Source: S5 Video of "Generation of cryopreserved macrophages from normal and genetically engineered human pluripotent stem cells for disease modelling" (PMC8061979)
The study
The authors make macrophages from a healthy-donor human iPSC line (01279) and from isogenic lines engineered to carry disease-associated mutations, and compare markers, phagocytosis, cytokine release and gene expression in live (never frozen) and cryopreserved cells.

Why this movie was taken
It is one of a set of phagocytosis films, one live and one cryopreserved culture per line. This one shows live macrophages homozygous for GRN R493X, an early stop codon in the progranulin gene, used as a model of neuronal ceroid lipofuscinosis. Cells were plated at 15,000 per well and 24 h later given S. aureus bioparticles labelled with pHrodo Red, a dye whose red fluorescence increases as pH falls, as in the compartments that hold engulfed particles. Single panel: phase contrast (grey) overlaid with red fluorescence, IncuCyte S3, 10x, one image about every 2 h for 6 days. The printed clock runs from 0d 1h 39m to 6d 0h 0m. Scale bar 400 µm; field 1.75 x 1.29 mm.

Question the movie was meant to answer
Do live GRN R493X macrophages take up the bioparticles, and how does the red signal behave over time?

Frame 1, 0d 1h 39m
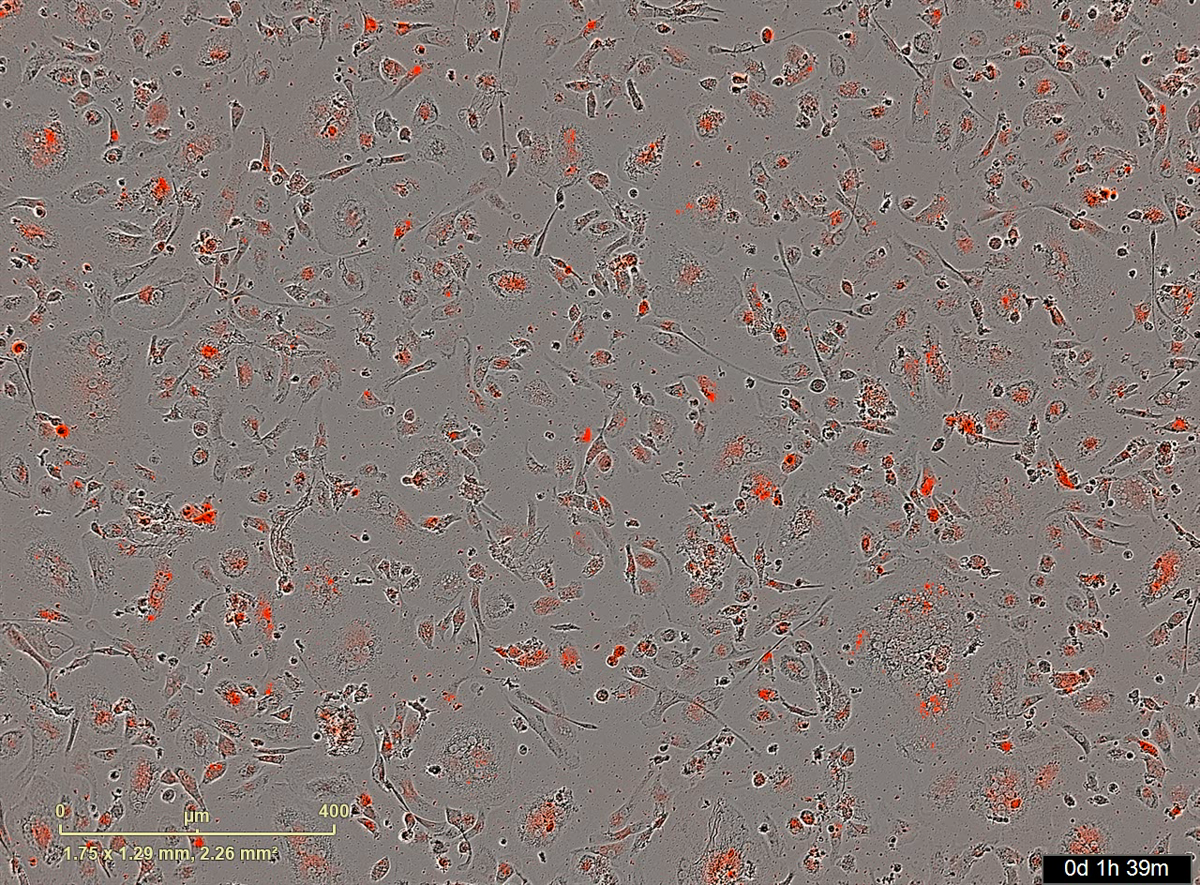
These are human iPSC-derived macrophages, phagocytes that bind bacteria through surface receptors, wrap them in actin-driven membrane and seal them into phagosomes. Proton pumps and fusion with lysosomes then acidify that compartment, and hydrolases digest the cargo. Progranulin normally travels to lysosomes, where it and the granulins cut from it support enzyme activity and lipid handling. R493X on both alleles should leave little or none, so the film tests whether such cells still engulf and acidify S. aureus particles, and how long the signal lasts. pHrodo reports particles in acidic surroundings; it measures neither digestion nor lysosomal enzyme activity.

By 1 h 39 min, uptake and acidification are already well under way: many macrophages carry pHrodo signal, often as granules clustered in the cell body, while the dark specks between cells are mostly non-fluorescent, probably particles still outside at neutral pH. Loads differ widely, from faint to very bright, perhaps reflecting different particle encounters or phagosome maturation. The macrophages are also mixed in form, including rounded, spindle-shaped and broadly spread cells. A few huge granular bodies could be fused giant cells or cell clusters. With no control line here, nothing yet separates mutant from normal behaviour.

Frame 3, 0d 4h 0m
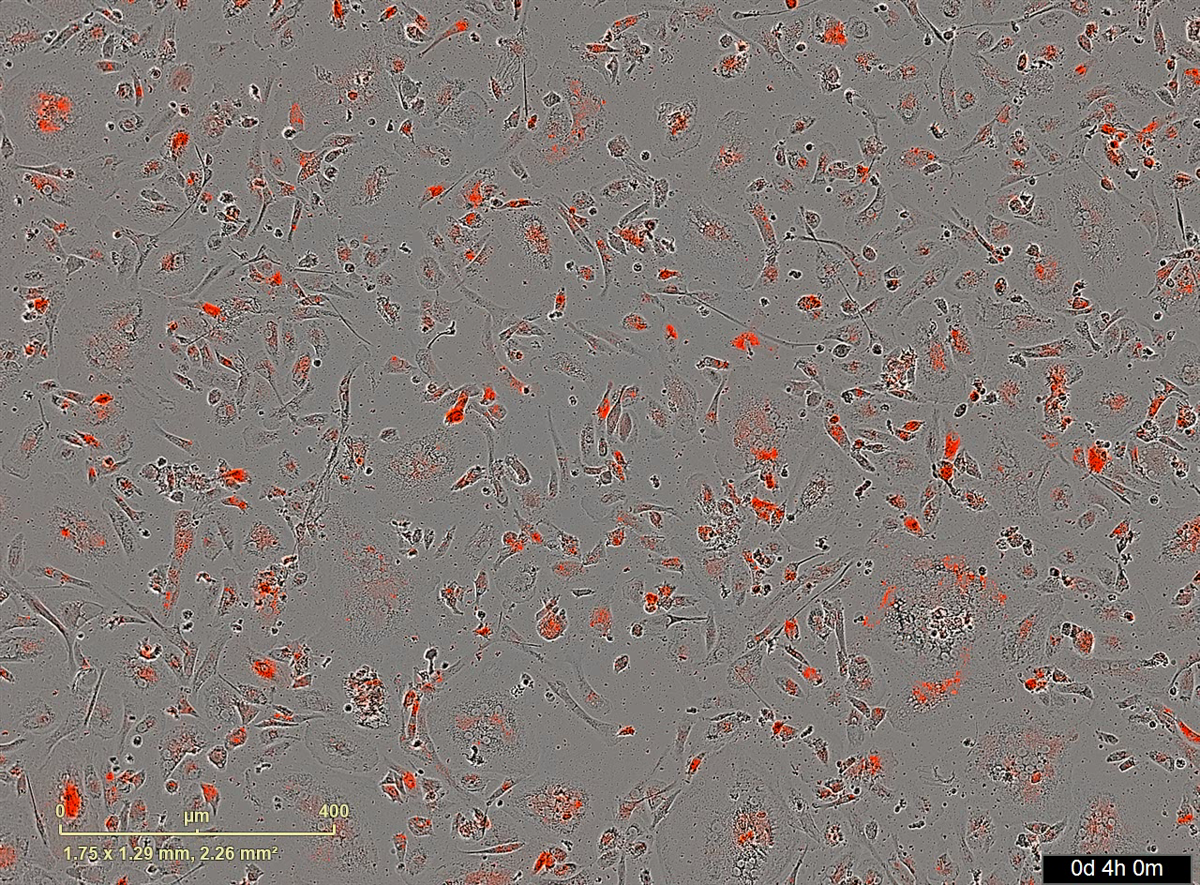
The macrophages keep taking up particles and their phagosomes keep acidifying. By 4 h total pHrodo signal in cells is about a quarter higher than at 1 h 39 min, and the strongly lit area has grown by about three quarters, so acidification is deepening in individual cells as well as spreading. Part of the first wave had happened before filming began, but it was far from complete. Dark specks between cells are about as numerous as before, so uptake has not yet visibly depleted the particles outside. Smaller cells move and change shape between frames, so they are still actively motile while loaded.

The largest granular body now looks more like one giant, possibly fused, cell than a loose cluster: a thin sheet of cytoplasm surrounds its vacuole-rich centre, and the pHrodo-positive patches have extended into arcs around that centre. Phagosomes are probably being transported and gathered there, perhaps with new uptake at the margin. Early engulfment and acidification therefore do not require normal progranulin; whether they run at normal speed cannot be judged here.

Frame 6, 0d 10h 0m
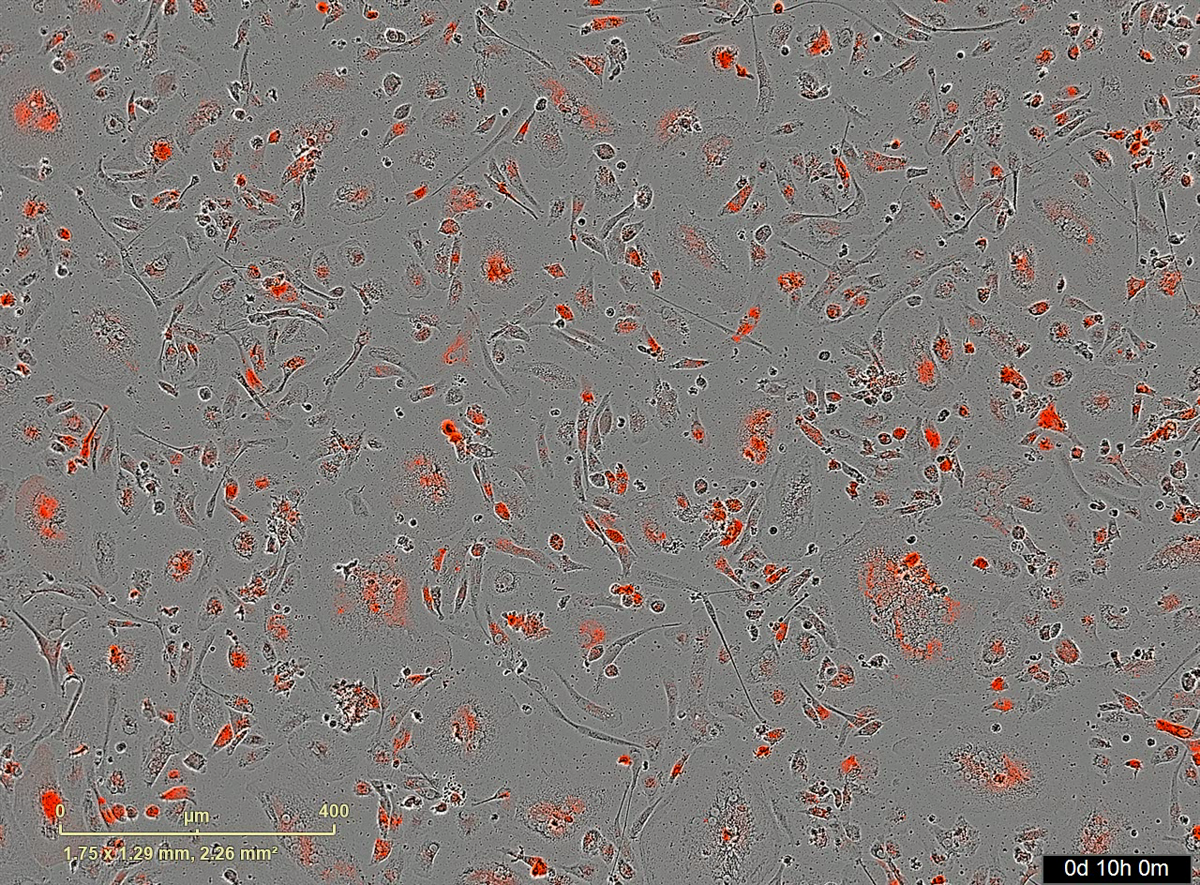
The macrophages are still filling their acidic compartments and also handling cargo already inside them. Overall pHrodo signal rises by about a fifth between 4 and 10 h, and in several large spread cells it becomes stronger and more concentrated around the cell body. That fits continued uptake together with phagosomes moving inward on microtubules, probably by dynein, and fusing with lysosomes as they acidify further. In mouse bone-marrow macrophages, S. aureus signal levels off at about 5 h (PMC5012892), so this population is filling more slowly, although cell source and particle dose differ.

The giant cell shows the gathering best. Its separate outer arcs draw in over successive hours to form a tighter ring around the vacuole-rich centre, while the thin cytoplasm spreads asymmetrically. A small, brightly loaded cell reaches that centre's edge and appears to lie over it by 10 h; fusion, engulfment or simple overlap are all possible.

Fine specks still lie between cells at 10 h, so uptake has not exhausted the supply. The rising signal shows that acidic compartments can be formed and held for hours without normal progranulin, but says nothing about how well their contents are digested.

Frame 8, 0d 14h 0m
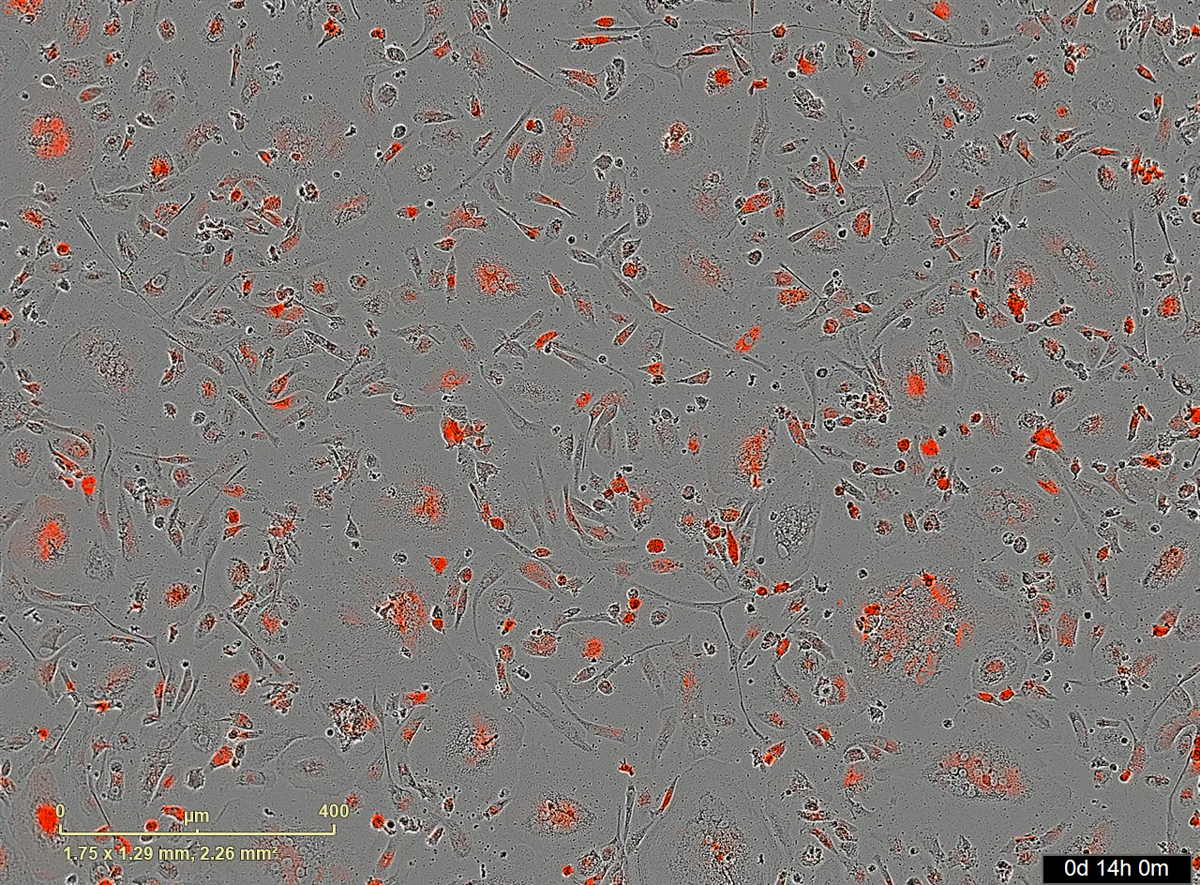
The macrophages keep their cargo acidic but go on rearranging it, so the inward gathering I described at 10 h was not a one-way step. In the giant cell the strong crescent of pHrodo signal breaks up by 12 h, and by 14 h it is scattered as patches and streaks through and around a rounder, vacuole-rich centre. Phagosomes and lysosomes are probably moving both ways on microtubules, by kinesin as well as dynein, while the cell changes shape; some signal loss or a focus shift could contribute. Other large cells differ: one below and left of the field centre now holds its signal more to one side of its granular body.

Small loaded cells still migrate and change shape, so carrying cargo has not immobilised them. Across the population the signal gains only about 6% in four hours, and specks remain between cells. New acidification now only slightly outpaces any loss; the slowing does not show whether digestion is normal.

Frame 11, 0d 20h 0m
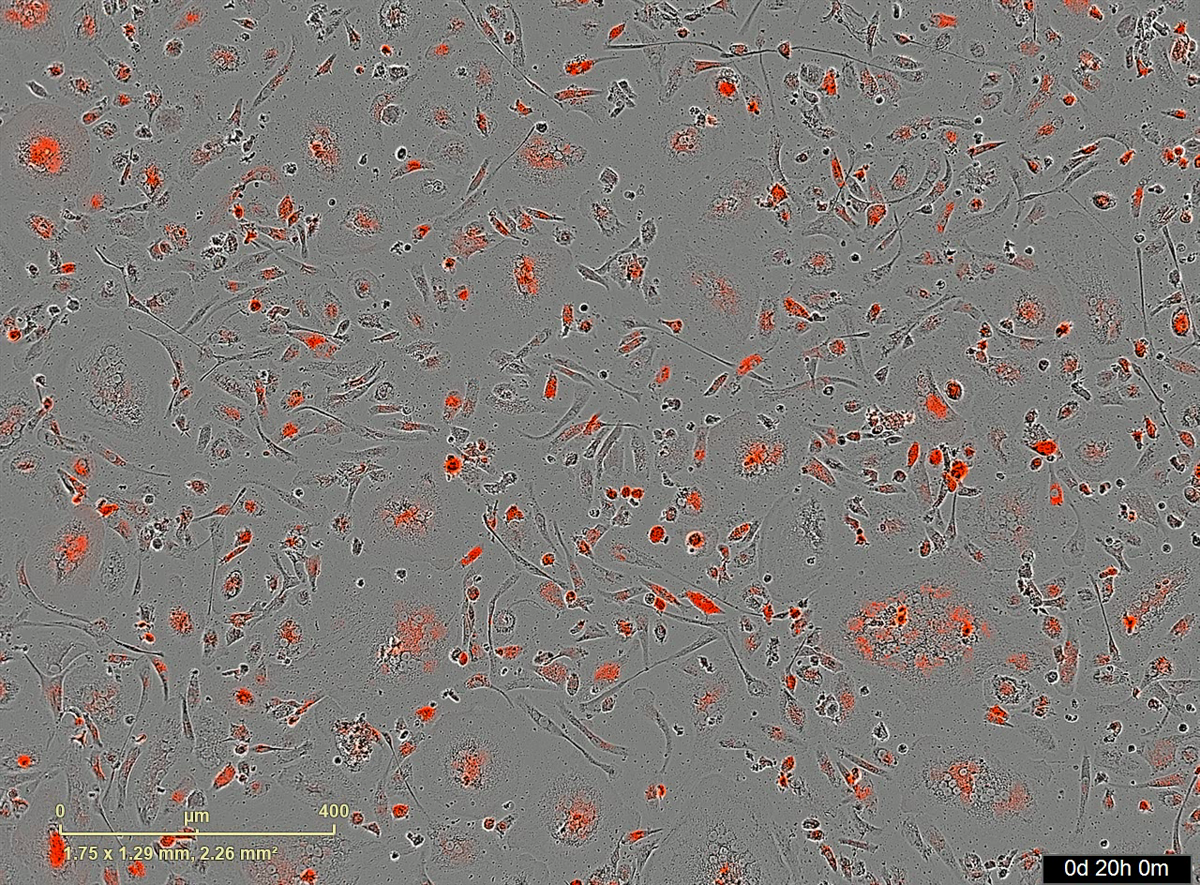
The macrophages are entering a holding phase: their cargo stays acidic, and most of the change is movement of cells and compartments. In the giant cell, the pHrodo patches scattered at 14 h shift toward one edge and then spread around the rim of the vacuole-rich centre, which stretches into an oval by 20 h. This second rearrangement supports continuing two-way transport coupled to changes in cell shape. The large cell right of the field centre instead rounds up its elongated centre and gathers its signal there.

Nearby, another large, vacuole-rich cell stays almost free of pHrodo signal throughout, so being large and vacuolated does not guarantee a heavy load. Its vacuoles could be macropinosomes, lipid or swollen lysosomes; without a control line they cannot be blamed on progranulin loss.

Some brightly loaded small cells are now rounded, perhaps from weakened adhesion or early death, though many others remain elongated and motile. Population signal tops out near 16 h at about 1.6 times its level at 1 h 39 min and is only slightly lower at 20 h, so net filling has stopped.

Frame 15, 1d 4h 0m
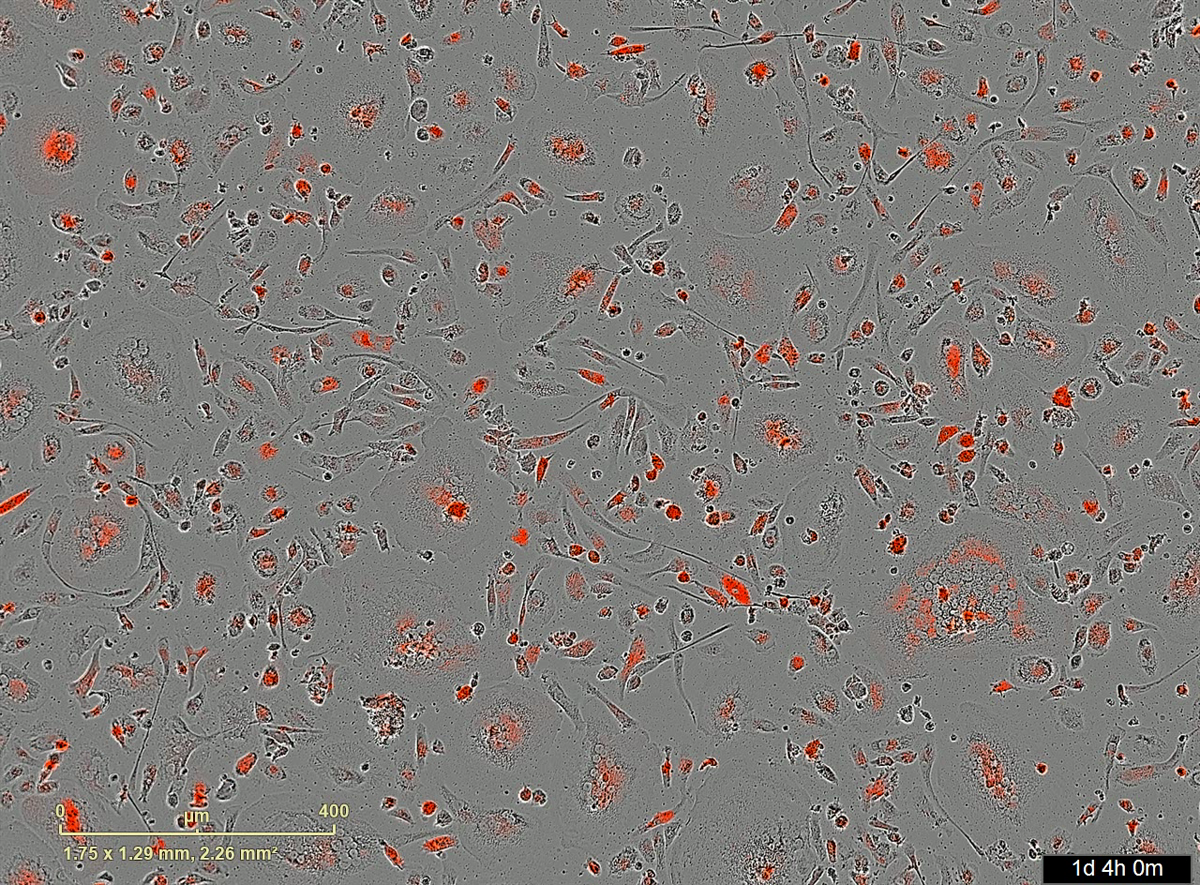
The macrophages still hold cargo in acidic compartments past 28 h, with no clear population-wide gain or loss of pHrodo signal. The giant cell rearranges again: its oval centre becomes dome-shaped by 26 h, and a broad arc of signal forms along the domed side, leaving much of the vacuole-rich interior dimmer by 28 h. This resembles the arcs seen at 4 h, so loaded phagolysosomes probably cycle between centre and periphery as the cytoskeleton reshapes the cell.

Several compact, intensely pHrodo-positive bodies stay within the outline of that centre while it shifts. Their persistence makes brief passage of a cell overhead less likely and fits engulfed loaded cells or large phagosomes, although cells stuck on top remain possible.

The large cell below the giant one narrows, drawing its signal into an elongated band. The nearby vacuolated cell stays nearly signal-free, so these cells are not visibly equalising their loads. Fine specks persist outside cells, and degradation remains untested.

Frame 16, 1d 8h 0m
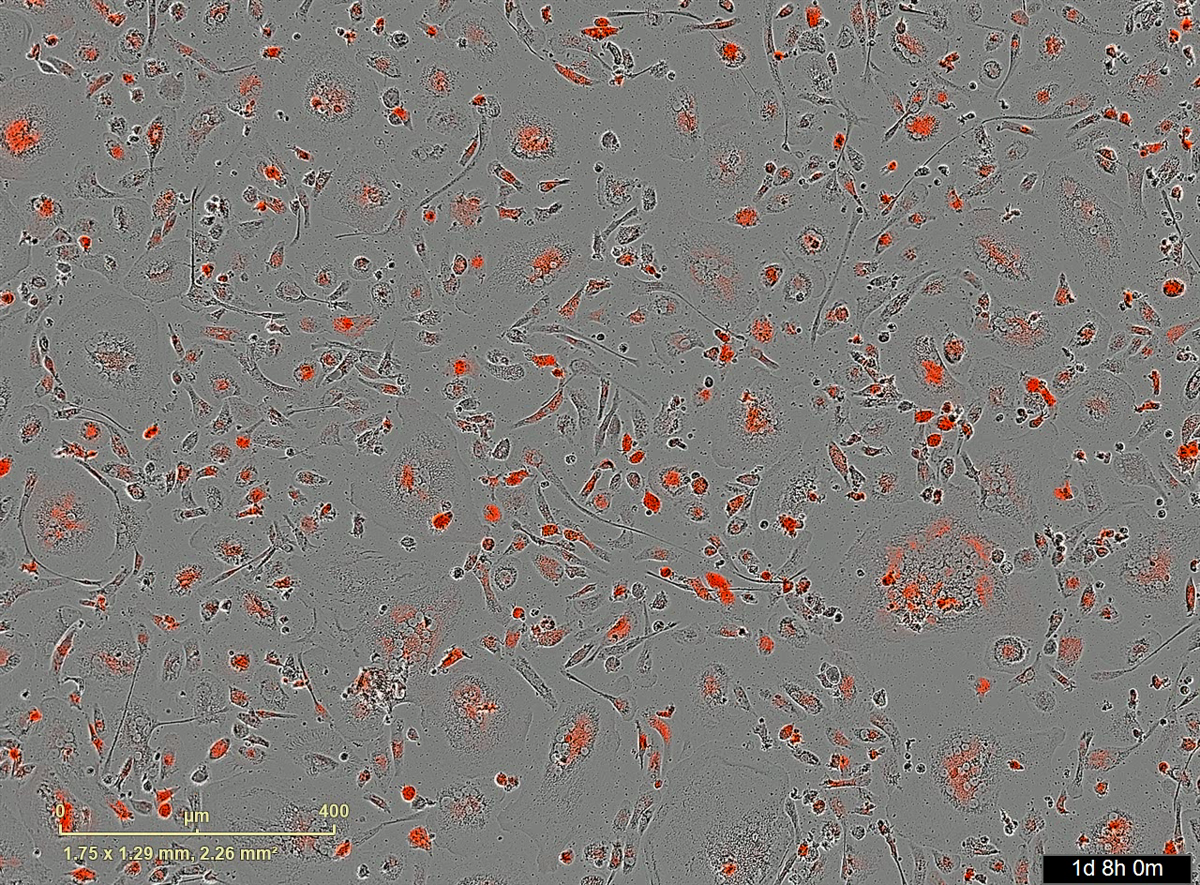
The macrophages continue to hold acidic cargo at 32 h, with no clear population-wide change in pHrodo signal; what changes is its distribution and which cells touch. In the giant cell, the broad arc breaks into separate patches along the rim, while signal persists among the vacuoles on the opposite side. This again fits phagolysosomes redistributing as the cell reshapes, rather than acidity being lost.

Contacts between small and large cells are also changing. A brightly loaded body now lies against the vacuolated centre of the nearly signal-free neighbour. Left of the field centre, a compact bright body that lay within a large cell's granular centre now appears at its edge, which favours overlap there over engulfment. Farther down, a clump of granular cells meets a large cell's vacuolated centre. Adhesion, clearance of dying cells or early fusion are all possible; contact alone shows no cargo transfer. Extracellular specks persist.

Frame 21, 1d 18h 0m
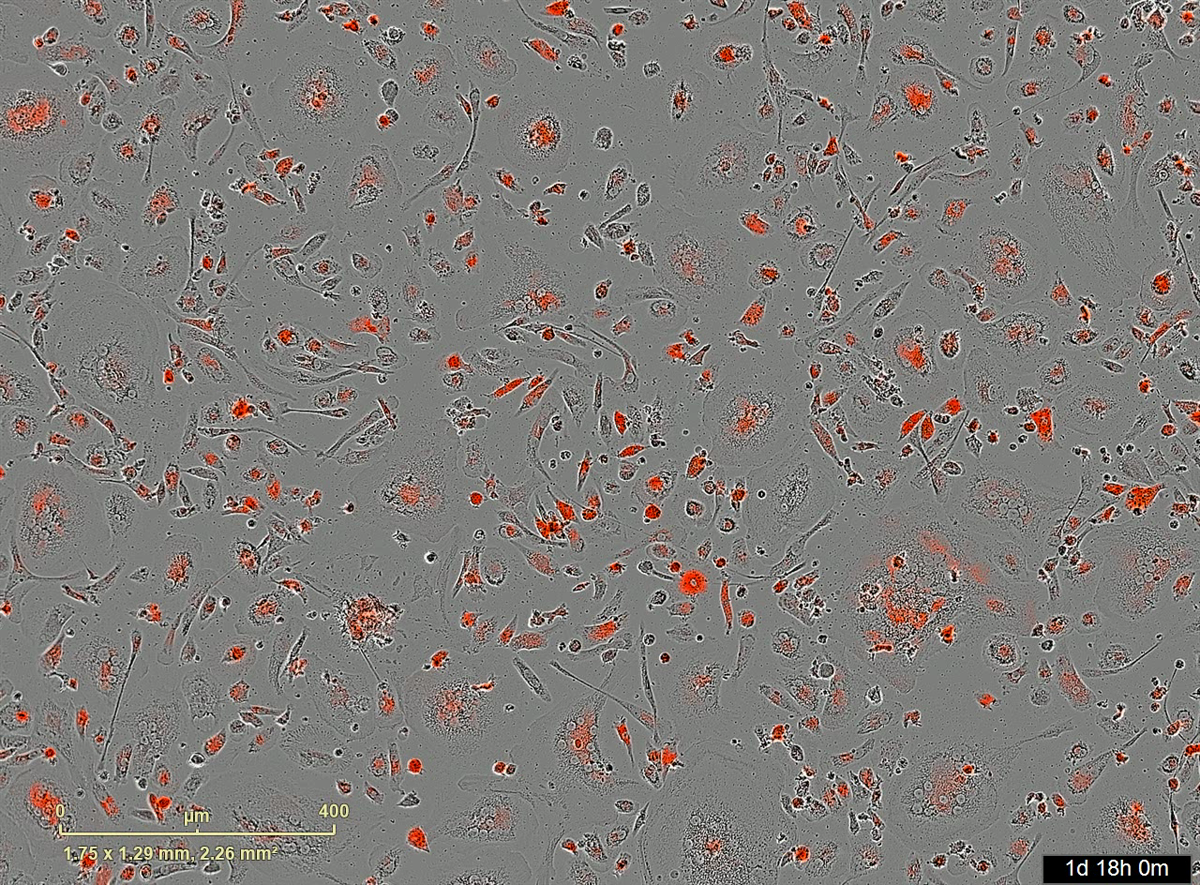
Most macrophages still hold acidic cargo at 42 h without a clear population-wide change in pHrodo signal, but one large cell has lost its spread form. Below and left of the field centre, the granular clump closes over the vacuolated centre it touched at 32 h. By 38 h that centre is no longer distinct, and a compact, pHrodo-positive mass remains. The large cell probably retracted into the clump, concentrating its signal; death with corpse clearance, aggregation or fusion could each produce this. One such event cannot be blamed on progranulin loss.

Near the field centre, an elongated, heavily loaded cell rounds into a disc, its signal surrounding a small central gap, perhaps the nucleus or a vacuole. It then stays nearly in place. The giant cell again redistributes its phagolysosomes, with a broad streak now reaching outward from its centre. The bright body at the edge of the large cell left of centre has gone, strengthening the case for overlap there.

